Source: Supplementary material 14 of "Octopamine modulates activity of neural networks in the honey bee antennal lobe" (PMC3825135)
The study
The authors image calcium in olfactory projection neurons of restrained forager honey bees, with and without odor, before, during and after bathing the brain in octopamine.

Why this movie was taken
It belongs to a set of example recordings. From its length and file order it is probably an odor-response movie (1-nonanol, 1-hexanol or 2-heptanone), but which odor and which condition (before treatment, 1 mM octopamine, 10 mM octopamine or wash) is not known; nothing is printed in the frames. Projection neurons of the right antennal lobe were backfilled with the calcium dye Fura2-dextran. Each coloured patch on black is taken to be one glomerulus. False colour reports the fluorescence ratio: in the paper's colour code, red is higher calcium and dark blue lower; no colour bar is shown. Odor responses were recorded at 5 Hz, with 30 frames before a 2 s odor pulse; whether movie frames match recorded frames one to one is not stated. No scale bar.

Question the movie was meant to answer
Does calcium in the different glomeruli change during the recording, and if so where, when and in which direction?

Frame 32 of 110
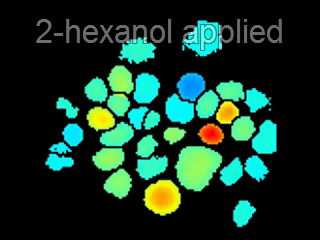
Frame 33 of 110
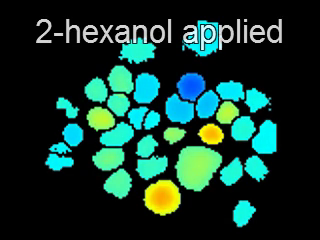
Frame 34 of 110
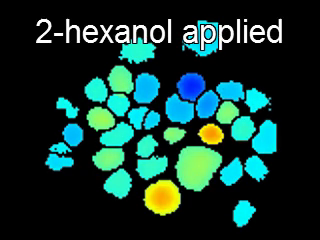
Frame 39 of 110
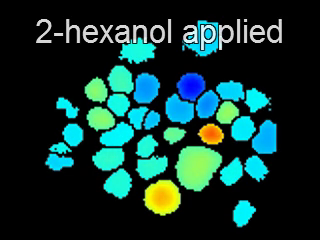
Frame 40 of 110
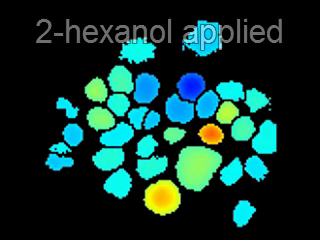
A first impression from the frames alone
Projection neurons of one glomerulus stay raised long after a 2 s odor and decline only very slowly. Seen: calcium jumps in frame 32, holds through the labelled odor period, then falls gradually and is still clearly above its starting level before the late flank-wide rise begins. The small oval responder fades more and fluctuates more over the same time. My notes on companion recordings say this glomerulus returns near rest within a few seconds in the untreated recording, so a fixed slow clearance is an unlikely cause. Inference: the projection neurons keep firing through prolonged excitation or reduced feedback inhibition, or octopamine slows the shut-off. A standing optical offset remains possible.

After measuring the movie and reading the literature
Long odor after-response, probably from a mislabelled nonanol trial
In one recording, three of twelve responding patches of a bee's smell centre stay raised for many seconds after a two-second odor; the pattern resembles the paper's nonanol response, which outlasts the odor even without octopamine, so the printed odor label is probably wrong and octopamine need not be the cause.

The test that would settle this, correlating the file with the paper's nonanol movies, could not be run: the five-movie limit was used.

The observation stands. The round basal glomerulus jumps by about 90 display units in one frame, against a baseline SD of 3.8, and three quarters of the step remains at frames 60-82. It is not alone: 3 of 12 responding patches keep more than half their onset, and the large neighbour is flatter. The oval responder fades faster and is noisier, as stated. Most patches return to rest, and one is inhibited and recovers, so this is not a general optical offset.

In five of five companion movies the same patch halves within 0.6-3.2 s, and no responder keeps half its onset. That rules out a fixed slow clearance and seems to point to octopamine. But nothing persists at ten times the dose with the same printed odor, nor at the same dose with heptanone.

The likelier reason is that this is not the labelled trial. The three other "2-hexanol" movies agree with one another (r = 0.87-0.88) and not with this one (0.27-0.35). A top patch excited in those three is inhibited here, and the round patch moves from rank 11-20 to rank 2 of 31. In Fig. 1c nonanol excites A33 at the base and A17 above and right of it, and inhibits A29 at the top. Fig. 3c and 3d show A33 weak and A29 positive for hexanol, A33 strongest and A29 negative for nonanol. Fig. S1a shows nonanol leaving a few glomeruli raised for many seconds without octopamine too, and the text says some glomeruli decay slowly.

Evidence against nonanol: outside the four key patches the pattern correlates 0.80 with heptanone, and A33 decays faster in Fig. 1d and S1a than the round patch here. A wrong heptanone label remains possible (about 15%), but heptanone responses are brief. I put nonanol at about 70%. Glomerulus names are matched by position; the printed octopamine dose could also be wrong.

So long after-responses in a few glomeruli are already plotted in this paper, before octopamine, and the reading that octopamine slows the shut-off is not supported. Whether raised calcium means continued firing, lingering odor or slow calcium removal is untested. Later bee and fly imaging also reports prolonged responses. What remains is a warning about a probably mislabelled supplementary movie.

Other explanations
(a) Mislabelled 2-heptanone trial (about 15%). For: onset r 0.84 (0.72-0.92) with heptanone 1 mM, and 0.80 with both heptanone movies without the four key patches; #5 inhibited in 2 of 2. Against: 0 of 28 responders in those two movies keep half their onset; #32 halves in under 1 s; no long raised row in Fig. 3a.
(b) True hexanol trial with octopamine slowing shut-off (about 5%). For: printed label; the paper stresses variable effects across animals (Fig. 6). Against: 0 of 30 responders persist at 10 mM hexanol and 0 of 13 at 1 mM heptanone; the pattern would have to change and change back; Fig. 3c shows no negative bars at 1 mM.
(c) Local optical or movement offset, whatever the odor (about 10%). For: abrupt step, smooth decay, ratio only, no raw 340/380 nm channel. Against: neighbours #28, #31, #26 return to within 0-7 units; #5 moves the other way and recovers; frame-to-frame noise of #32 and #25 correlates only 0.3.
(d) Cause of the persistence if neural: prolonged spiking, lingering odor, or slow calcium removal after a strong load. Fast fall of #32 in five movies argues against a fixed slow clearance only. Lingering of nonanol, a less volatile molecule (established knowledge), is plausible. Not separable here.

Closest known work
PMC3825135 (source, opened): slow post-odor decay in a few strong glomeruli for nonanol, before and during octopamine. Same phenomenon; differs in the movie's hexanol label and in #32 falling more slowly than A33 in Fig. 1d. Left as new: only the probable labelling error.

PMC11377060 (opened, passages): honey bee projection-neuron calcium; a class of excitation outlasting the odor, and almost 50% of responses prolonged or changing direction after offset. Same kind; no octopamine result in the passages returned.

PMC5960692 (opened, passages): Drosophila, stimulus-outlasting calcium in receptor axons, projection neurons and Kenyon cells. Same kind, other insect.

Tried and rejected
Whole-field offset or drift: rejected, median late change 1.8 units. Uniqueness of the round patch: rejected, 3 of 12 responders persist. Slow decay as a fixed property of this patch or its dye: rejected, fast in five of five other movies. Octopamine dose effect: no support at 10 mM. Leave-four-out pattern test: came out nearer heptanone than hexanol, so the nonanol probability was lowered. First automatic mask failed (black last frame); replaced by a median mask. A sixth movie, to test nonanol directly, was refused.

